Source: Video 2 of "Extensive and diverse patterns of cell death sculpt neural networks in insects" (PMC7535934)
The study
The authors examine programmed cell death of neurons during insect development, and block it in Drosophila to ask what becomes of neurons that would normally die.

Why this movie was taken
To record neural activity in an intact, tethered adult fly (H99/XR38, deficient for proapoptotic genes) on a spherical treadmill. TDC2-GAL4 (octopaminergic) neurons, a mix of wild-type and normally doomed ones, express tdTomato (red, anatomical reference) and GCaMP6s (cyan, calcium reporter). Top right: two-photon horizontal section of the first thoracic (T1) ganglion of the ventral nerve cord; the yellow outline is the measured region, on the thickest branch of the neurite bifurcation. Below: synchronised side and front camera views, with a behaviour label (e.g. Rest). Left, plotted over time: CO2 puff (white), ROI %ΔR/R (GCaMP6s/tdTomato ratio, green), and ball rotations for forward (red), sideways (blue) and turning (magenta) speed. Background shading: light blue walking, grey resting, set by a speed threshold. The time axis runs from 0 to about 248 s. No scale bar is shown.

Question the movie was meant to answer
Is there any relation between the calcium signal in these neurites and what the fly is doing?

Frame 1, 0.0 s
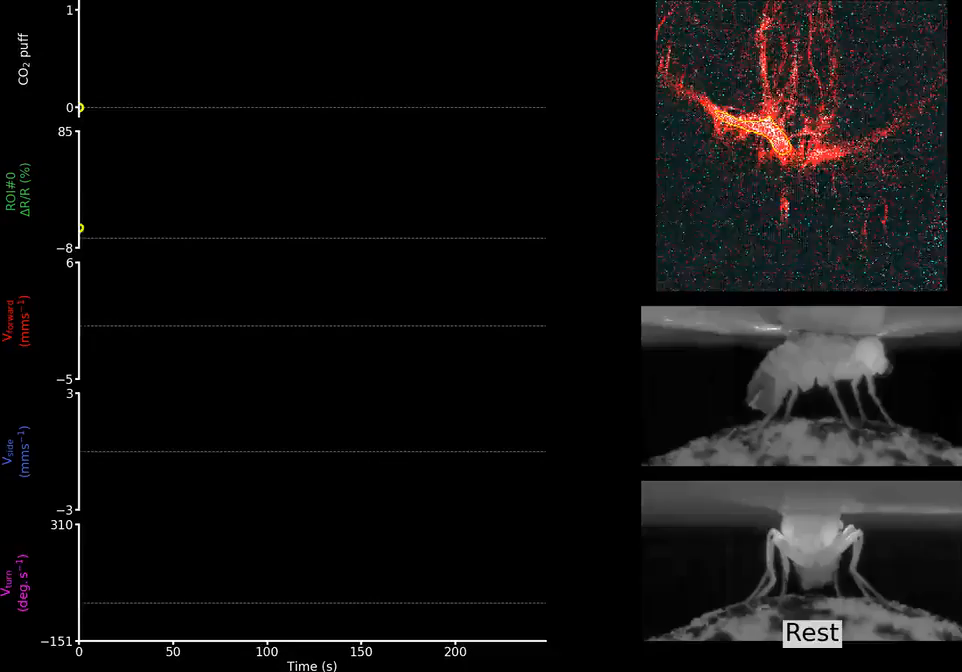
The octopaminergic neurons of the T1 ganglion, which serves the front legs, are being watched in an awake fly that is free to walk on the ball. Their neurites converge near the midline, where a thick bundle splits into two lateral branches, and finer processes run along the midline. This is the layout expected of median octopaminergic neurons, which in insects release octopamine (and tyramine) to modulate muscles and motor circuits, with different subsets recruited in different motor behaviours (PMC5867341).

Because the fly lacks proapoptotic genes, neurons that would have died are still here. The legend of this study's depth stack of the same area says the thicker branch, the one measured, likely holds mostly these "undead" neurons, so its signal is a population average that is probably weighted towards them. When the neurons fire, calcium enters and GCaMP6s brightens, while tdTomato does not respond to calcium. The ratio corrects for much tissue movement, but not for a depth shift that brings different neurites into the plane, and GCaMP6s decays slowly enough to blur rapid events. The experiment asks whether this ratio follows walking, with CO2 puffs as a possible trigger for movement.

At present the fly is resting, with its legs planted on the ball and no puff. tdTomato dominates the neurites, and ΔR/R is only about 8% on a scale reaching 85%, consistent with low activity. One time point cannot show any coupling to behaviour.

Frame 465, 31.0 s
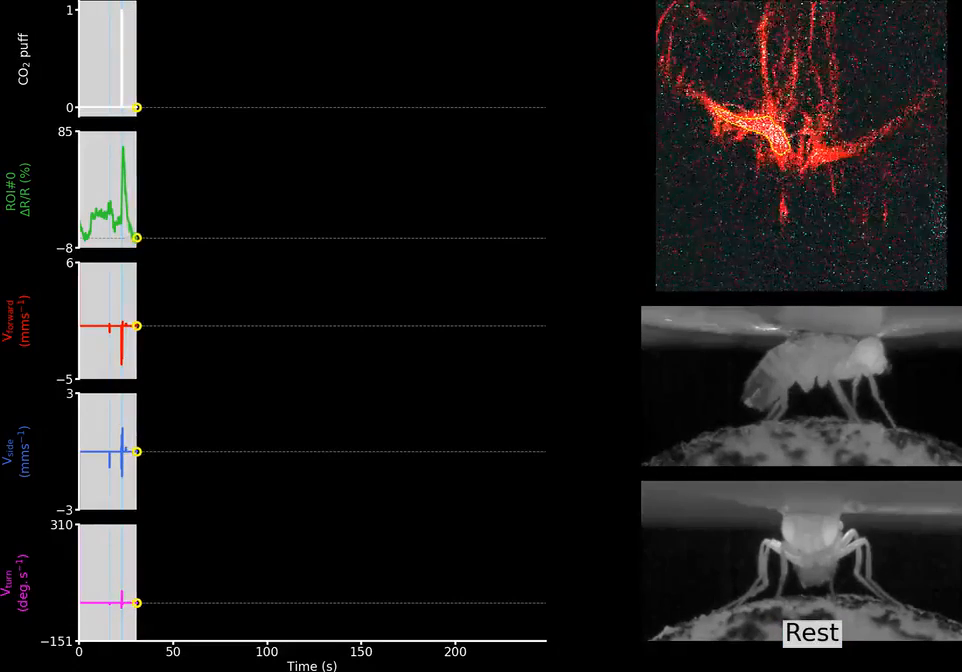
The octopaminergic neurons respond strongly as the fly is startled into moving. At about 22 s a CO2 puff arrives, the fly makes a brief backward lurch (near -3.5 mm/s) with sideways and slight turning components, and ΔR/R jumps to roughly 70%, the largest rise so far. GCaMP6s brightens in both lateral branches, so the response is probably bilateral. CO2 can be aversive to flies (PMC8076854), so the burst could reflect an arousal signal, the motor command, sensory input from the gas or the air movement, or a mix; their near coincidence cannot separate these. The fly then settles with its front legs more widely splayed, while calcium falls back to baseline over several seconds, outlasting the movement, as expected from GCaMP6s decay and perhaps some continued firing.

The earlier resting plateau is less convincing as activity. From about 7 s the ratio held near 20% with the ball still, but the tdTomato of the measured branch dimmed by roughly a quarter at the same time and its GCaMP6s did not brighten. The branch had probably slipped partly out of the plane, which by itself can raise the ratio. A weak, unprompted twitch near 16 s, in which the fly kicked a hind leg off the ball, brought only a small additional rise.

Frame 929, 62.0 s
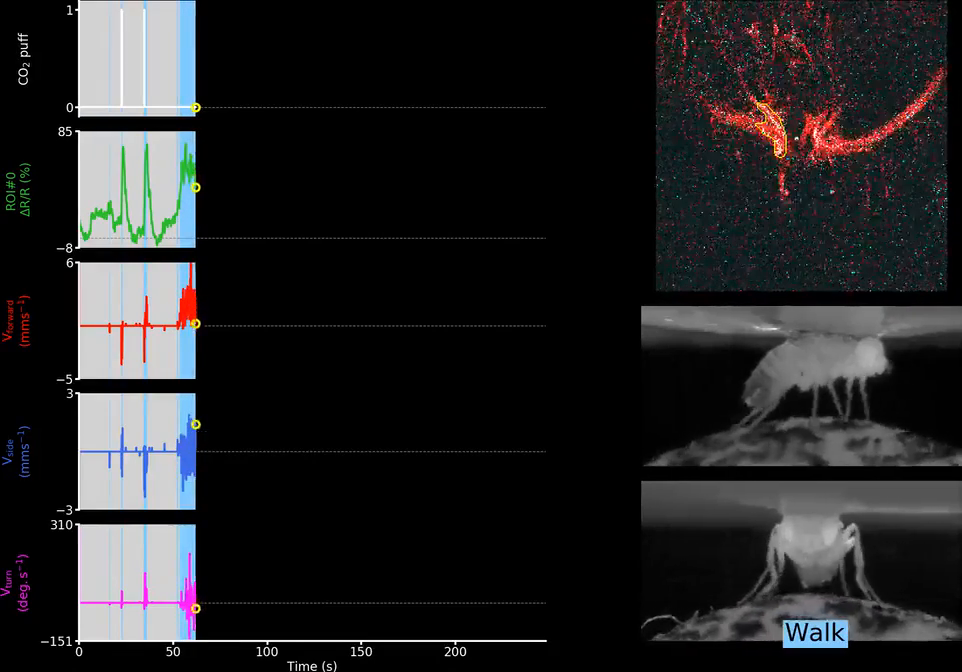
The octopaminergic neurons now stay active through a walking bout that no puff triggered, so CO2 is not required to excite them. A second puff near 35 s first repeats the earlier response: the fly lurches backward, then steps forward and turns, and ΔR/R peaks near 75% before returning to baseline by about 41 s. From about 53 s the fly walks unprompted, mostly forward (up to about 6 mm/s) with rapid side-to-side swings. Calcium climbs over a few seconds in both lateral branches and remains well above baseline, fluctuating up to about 75% and reading about 40% now.

This supports coupling to locomotion or the arousal that accompanies it, although motor drive and feedback from the moving legs remain possible sources. In stick insects, leg octopaminergic neurons show calcium oscillations even when the leg nerves are cut off from feedback (PMC6108493), so central drive alone can be enough there.

Between about 44 and 51 s the ratio had already crept to about 14% with the fly still, but the measured branch was dimming in tdTomato and not brightening in GCaMP6s, so this is probably a shift of the plane. Only in the last second or so before the first leg movement does GCaMP6s rise slightly in the opposite branch while the ratio reaches about 20%. That could be arousal or motor preparation, though it is small and seen once.

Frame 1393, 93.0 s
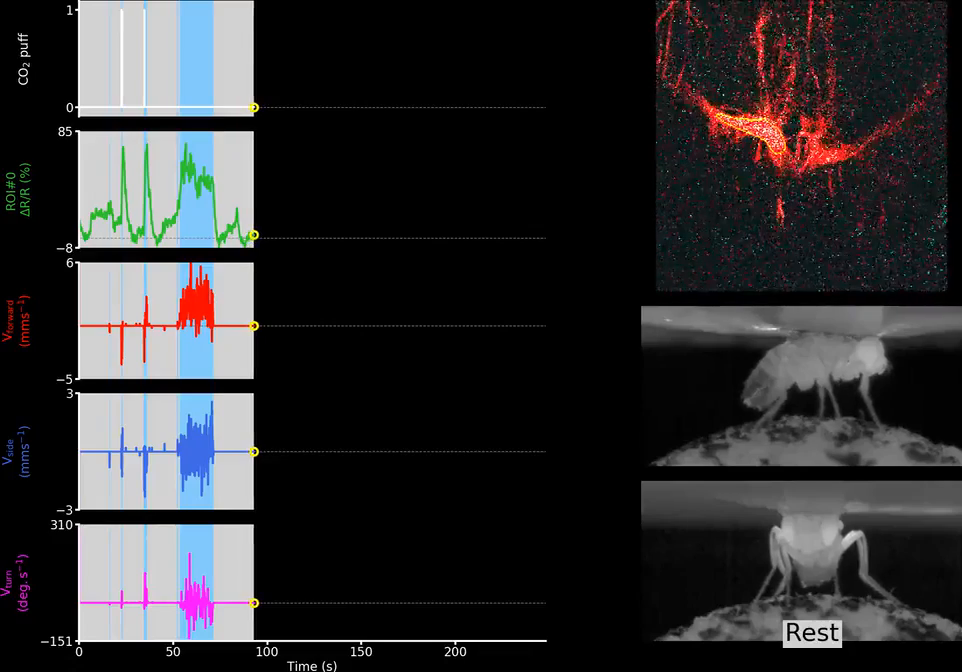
The octopaminergic neurons stay active until the fly stops walking, then fall quiet within seconds. During the rest of the bout, ΔR/R holds mostly around 40-55%. That is below its early peak although forward speed stays broadly similar, so the ratio is not a simple speed readout. Firing may have adapted, but tdTomato brightens in the measured branch and dims in the opposite one over the same seconds, so a shift in depth may account for part of the drop. The ball stops near 71 s, and by about 75 s the ratio is at or slightly below baseline. A decline this fast fits GCaMP6s decay after excitation ends, so drive to these neurons probably ceases with the bout.

Rest is not completely silent, however. From about 77 s the ratio creeps up, peaks near 24% at 84 s and returns to baseline by about 86 s, with no puff or ball rotation. Here tdTomato is steady and GCaMP6s brightens in both branches, so this is probably real activity. Neither legs nor abdomen visibly move, which points to a subthreshold arousal change or muscle tension without movement.

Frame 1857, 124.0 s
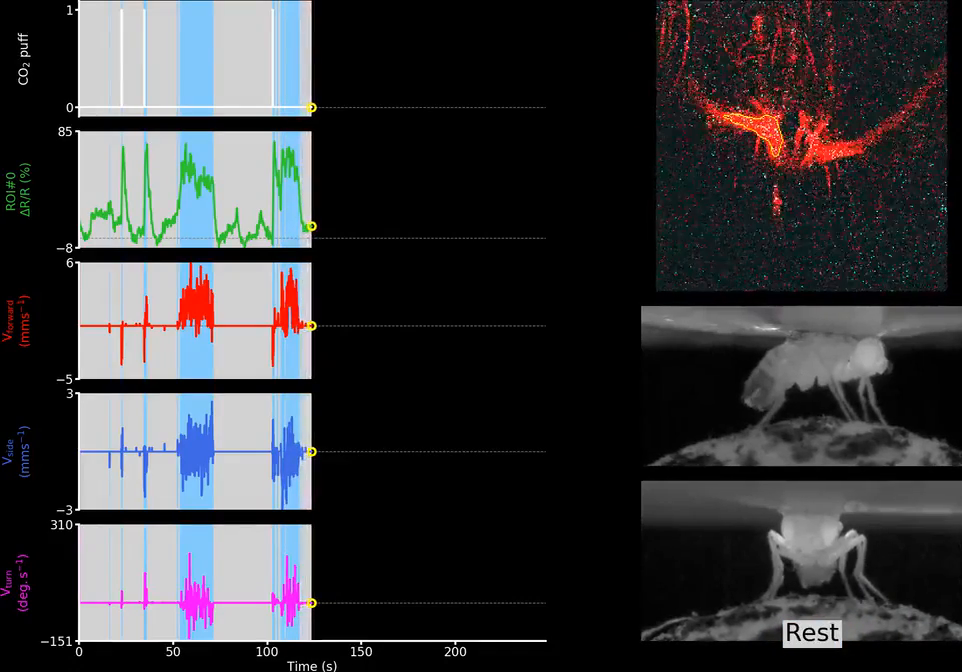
The octopaminergic neurons respond to a third startle and then stay active as it passes into a walking bout. The puff at about 103 s makes the fly lurch backward (to about -4 mm/s) and lift a front leg clear of the ball; ΔR/R rises from near baseline to about 75%. It drops partway as movement briefly weakens, then climbs again to about 55-70% when fast forward walking begins near 107 s. The same branch thus follows both the startle and the walking, so its signal is not tied to one movement direction, which fits general motor drive or arousal.

As walking fades around 116-118 s, calcium falls quickly, reading only about 12% during the last weak movements. Vigorous stepping probably demands more activity than slight ball rotation. The fly now rests near 9%.

A resting bump also recurs: ΔR/R reached nearly 20% near 96-97 s without a puff or a turn of the ball, then subsided before the startle, so these small rises do not reliably lead straight into walking. Unlike the 84 s bump, this one came with a visible adjustment: the fly shifted its legs, front legs included, and moved its abdomen. Leg or body effort that the ball does not register can therefore accompany a small rise.

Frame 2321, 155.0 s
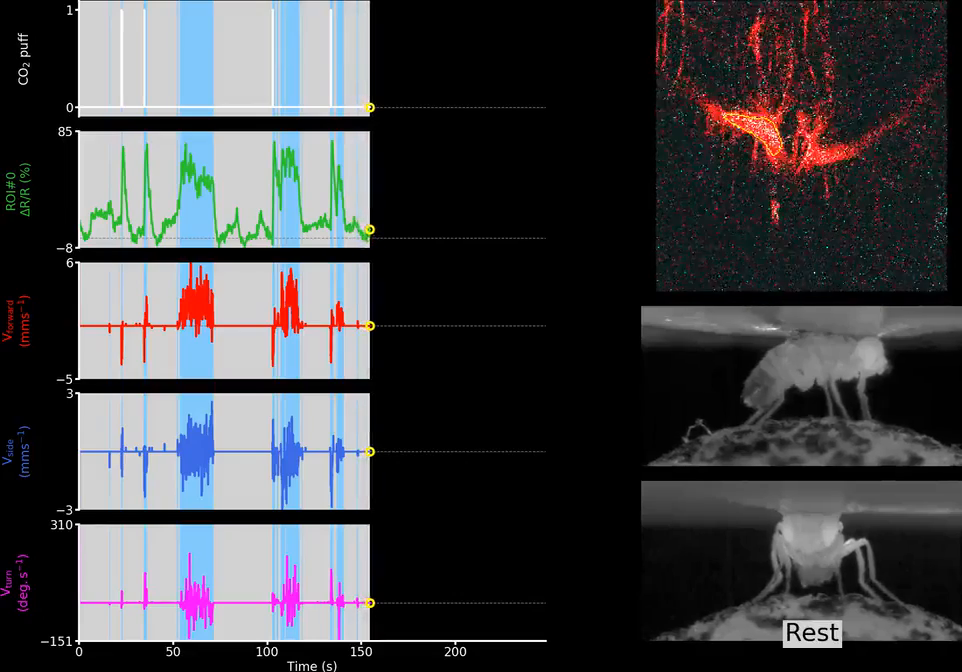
The octopaminergic neurons respond to a fourth startle, then show a second, smaller rise as the fly walks forward slowly. The puff near 134 s triggers a backward lurch with sideways and turning motion and a raised front leg. Backward speed has already peaked when ΔR/R is only about 25% and still climbing toward nearly 80%. This lag could simply be GCaMP6s rise time, so it does not show that movement drives the neurons. The response has not faded over four puffs, arguing against strong habituation.

The ratio falls partway, then recovers to roughly 55% during gentle walking (up to about 2 mm/s, with sharp turning) before easing through 40-45%. GCaMP6s brightens in the opposite branch too, again suggesting bilateral recruitment. The smaller rise hints at scaling with vigour, although the first bout's lower ratio at high speed shows the relation is loose. From about 141 s the fly is still, and calcium falls to about 10% within a few seconds. Near 148 s the fly shifts its legs and the ball turns slightly, yet the ratio does not rise; the minor bump, to about 14%, had come and gone about two seconds earlier. So small movements do not always recruit these neurons.

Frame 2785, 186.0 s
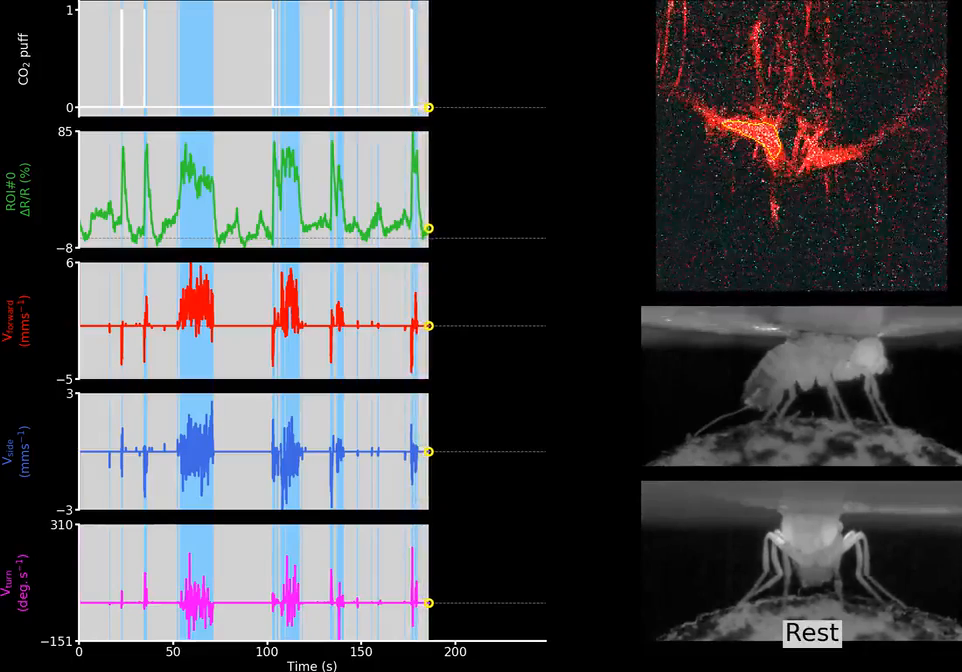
The octopaminergic neurons respond to a fifth startle as strongly as ever. The puff near 177 s drives a fast backward lurch (beyond -4 mm/s), then a sharp turn and brief forward stepping. ΔR/R climbs to about 80-85%, remains high through most of this movement, then falls to roughly 25% by 181 s and near baseline a few seconds later. This further weakens the case for habituation, and the short bout gives a short calcium episode, as coupling to movement or arousal predicts.

Before the puff, the resting neurons produced another small rise, to about 25-28% near 159-160 s, with two slight twitches and no puff. At the peak the fly lifted a front leg off the ball, and GCaMP6s brightened in both branches, so weak motor activity or fluctuating arousal could explain it. A slow creep to about 21% near 173 s ended with another slight twitch, but the measured branch dimmed in tdTomato then, so only the GCaMP6s rise in the opposite branch suggests activity.

The startle also resets posture: the splayed front leg returns to a symmetric stance. Calcium nonetheless settles near 8%, as at 155 s, so static leg position probably contributes little to this signal.

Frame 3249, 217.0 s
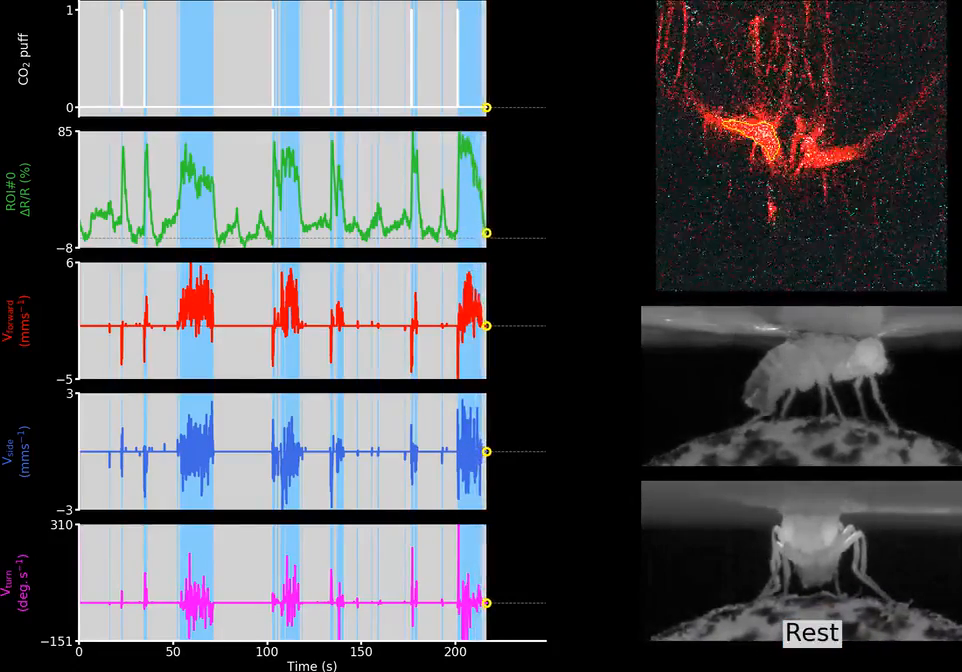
The octopaminergic neurons respond to a sixth puff, near 201 s, and stay active through the walking bout that follows. The fly lurches backward to about -5 mm/s and turns at around 300 deg/s, the strongest startle so far; ΔR/R is only about 13% and rising when the lurch is already under way, then reaches roughly 80%. GCaMP6s brightens in both lateral branches during fast forward walking (up to about 5 mm/s), again suggesting bilateral recruitment.

This time calcium declines before the fly stops: from about 208 s the ratio slides as forward walking weakens, reads about 45% near 212 s while the legs are still stepping, and is about 5% soon after walking ends near 215 s. The slide appears in both branches while tdTomato is nearly steady, so it is probably a real fall. Falling motor drive, waning arousal or adaptation could each explain it; the loose link to vigour looks somewhat stronger here.

Earlier, near 193 s, the largest resting bump yet, almost 40%, came without a puff and in both branches. The fly shifted its legs between about 192 and 194 s as calcium climbed, while the ball barely turned. A response so out of proportion to ball movement favours leg effort that barely turns the ball, or an arousal change, over strict speed coding.

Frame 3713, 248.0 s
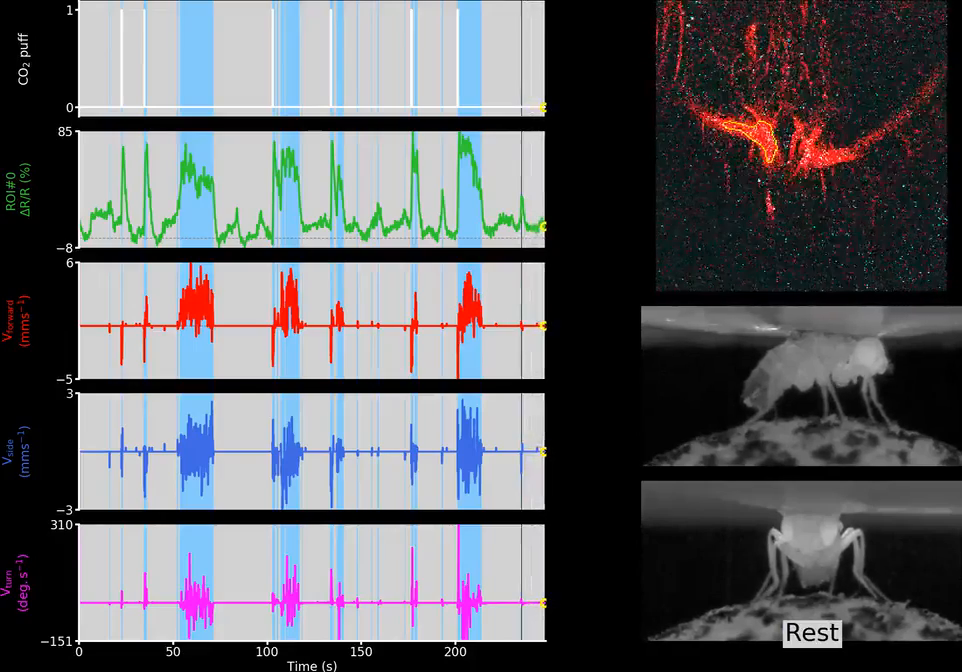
The octopaminergic neurons stay mostly quiet through this last rest period, with one brief burst that no puff triggered. ΔR/R creeps from near baseline to about 15% around 226-231 s while the ball is still, but the measured branch also dims in tdTomato then, so this creep may be a plane shift. Near 235 s the ratio jumps to roughly 35% as the fly shifts its legs with a sharp sideways twitch, then returns within seconds to about 10%. GCaMP6s brightens in both branches, so this burst is probably real, and like the 193 s event it is large for so little ball rotation, which fits brief leg effort or arousal better than speed coding. Not every adjustment does this: near 219 s the fly repositioned its legs with no rise, and a much weaker twitch near 222 s brought little change.

Across the recording, all six startles and the unprompted walk coincided with large calcium rises, while rest had only smaller bumps. Activity in this branch therefore tracks movement, but correlation cannot separate motor command, arousal and leg feedback. Since the measured branch likely holds mostly undead neurons according to the study's depth stack, they probably share this activity, though no neurite here can be assigned to an undead or a normal cell individually.

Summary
Octopaminergic neurons supply the ventral nerve cord with octopamine and tyramine, which in insects adjust muscles and motor circuits during exertion or arousal. Here their calcium in one T1 branch switches between low resting levels and large rises when the fly moves. Six CO2 puffs (about 22, 35, 103, 134, 177 and 201 s) each drive a backward lurch and raise ΔR/R to roughly 70-85%, with no sign of habituation. An unprompted walk from about 53 to 71 s holds the ratio at roughly 40-75%. The walking that follows the third and sixth puffs (about 107-118 s and 201-215 s) also keeps calcium high, while slower walking near 137-141 s brings a smaller rise, to about 55%. After each bout the ratio falls within seconds, consistent with ending excitation and GCaMP6s decay. Rest is quieter but not silent, with brief bumps of about 20-40%. The study's depth-stack legend says the thicker branch likely holds mostly undead neurons, so much of this signal is probably theirs.

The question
Yes: calcium in this branch rises when the fly moves and falls when it rests. The movie shows this association clearly for one fly. The 62 s frame is key, because the unprompted walk shows that a puff is not required; the 124, 186 and 248 s traces show the pattern repeating. The large rises appear in GCaMP6s itself and in both lateral branches, so tissue motion alone is unlikely to produce them. The relation is imperfect: amplitude follows speed only loosely, some resting bumps occur with little or no ball rotation, and small leg shifts near 148 and 219 s brought no rise. The movie cannot establish cause, since motor drive, arousal and leg feedback would look similar, and puffs coincide with movement. Slow resting changes of 10-20% should not be read as activity: the resting ratio tends to be higher when the branch's tdTomato is dimmer (correlation about -0.6 to -0.7), as a shifting plane would give. Undead neurons probably take part, but the movie does not assign the signal to individual undead or wild-type cells.

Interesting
First, the resting neurons sometimes burst with little or no ball rotation. Near 97, 159, 193 and 235 s the fly shifts or lifts legs, so effort that the ball hardly registers may be involved; near 84 s neither legs nor abdomen visibly move, which leaves arousal or muscle tension. I am confident of the bumps, which appear in both branches, but not of their cause; muscle recordings with limb tracking would test this.

Second, the ratio declines within long bouts. After about 208 s it falls in both branches with nearly steady tdTomato, as forward walking weakens, so a real fall is likely. After about 60 s forward speed stays broadly similar, but the plane shifts at the same time, so this case is weaker. Firing may adapt or arousal wane; electrophysiology during long walks, with a calcium-insensitive GFP/tdTomato control for motion, could distinguish these from an imaging effect.

Third, GCaMP6s may rise slightly about a second before the first leg movement of the unprompted walk, perhaps reflecting preparation or arousal. The longer creep from about 44 s is probably a plane shift. Confidence is low, because this is one small event. In deafferented stick insects, leg octopaminergic neurons are active without feedback (PMC6108493), so a central origin is plausible. Volumetric imaging across many spontaneous walks, then optogenetic silencing, could test whether such rises predict or promote walking.

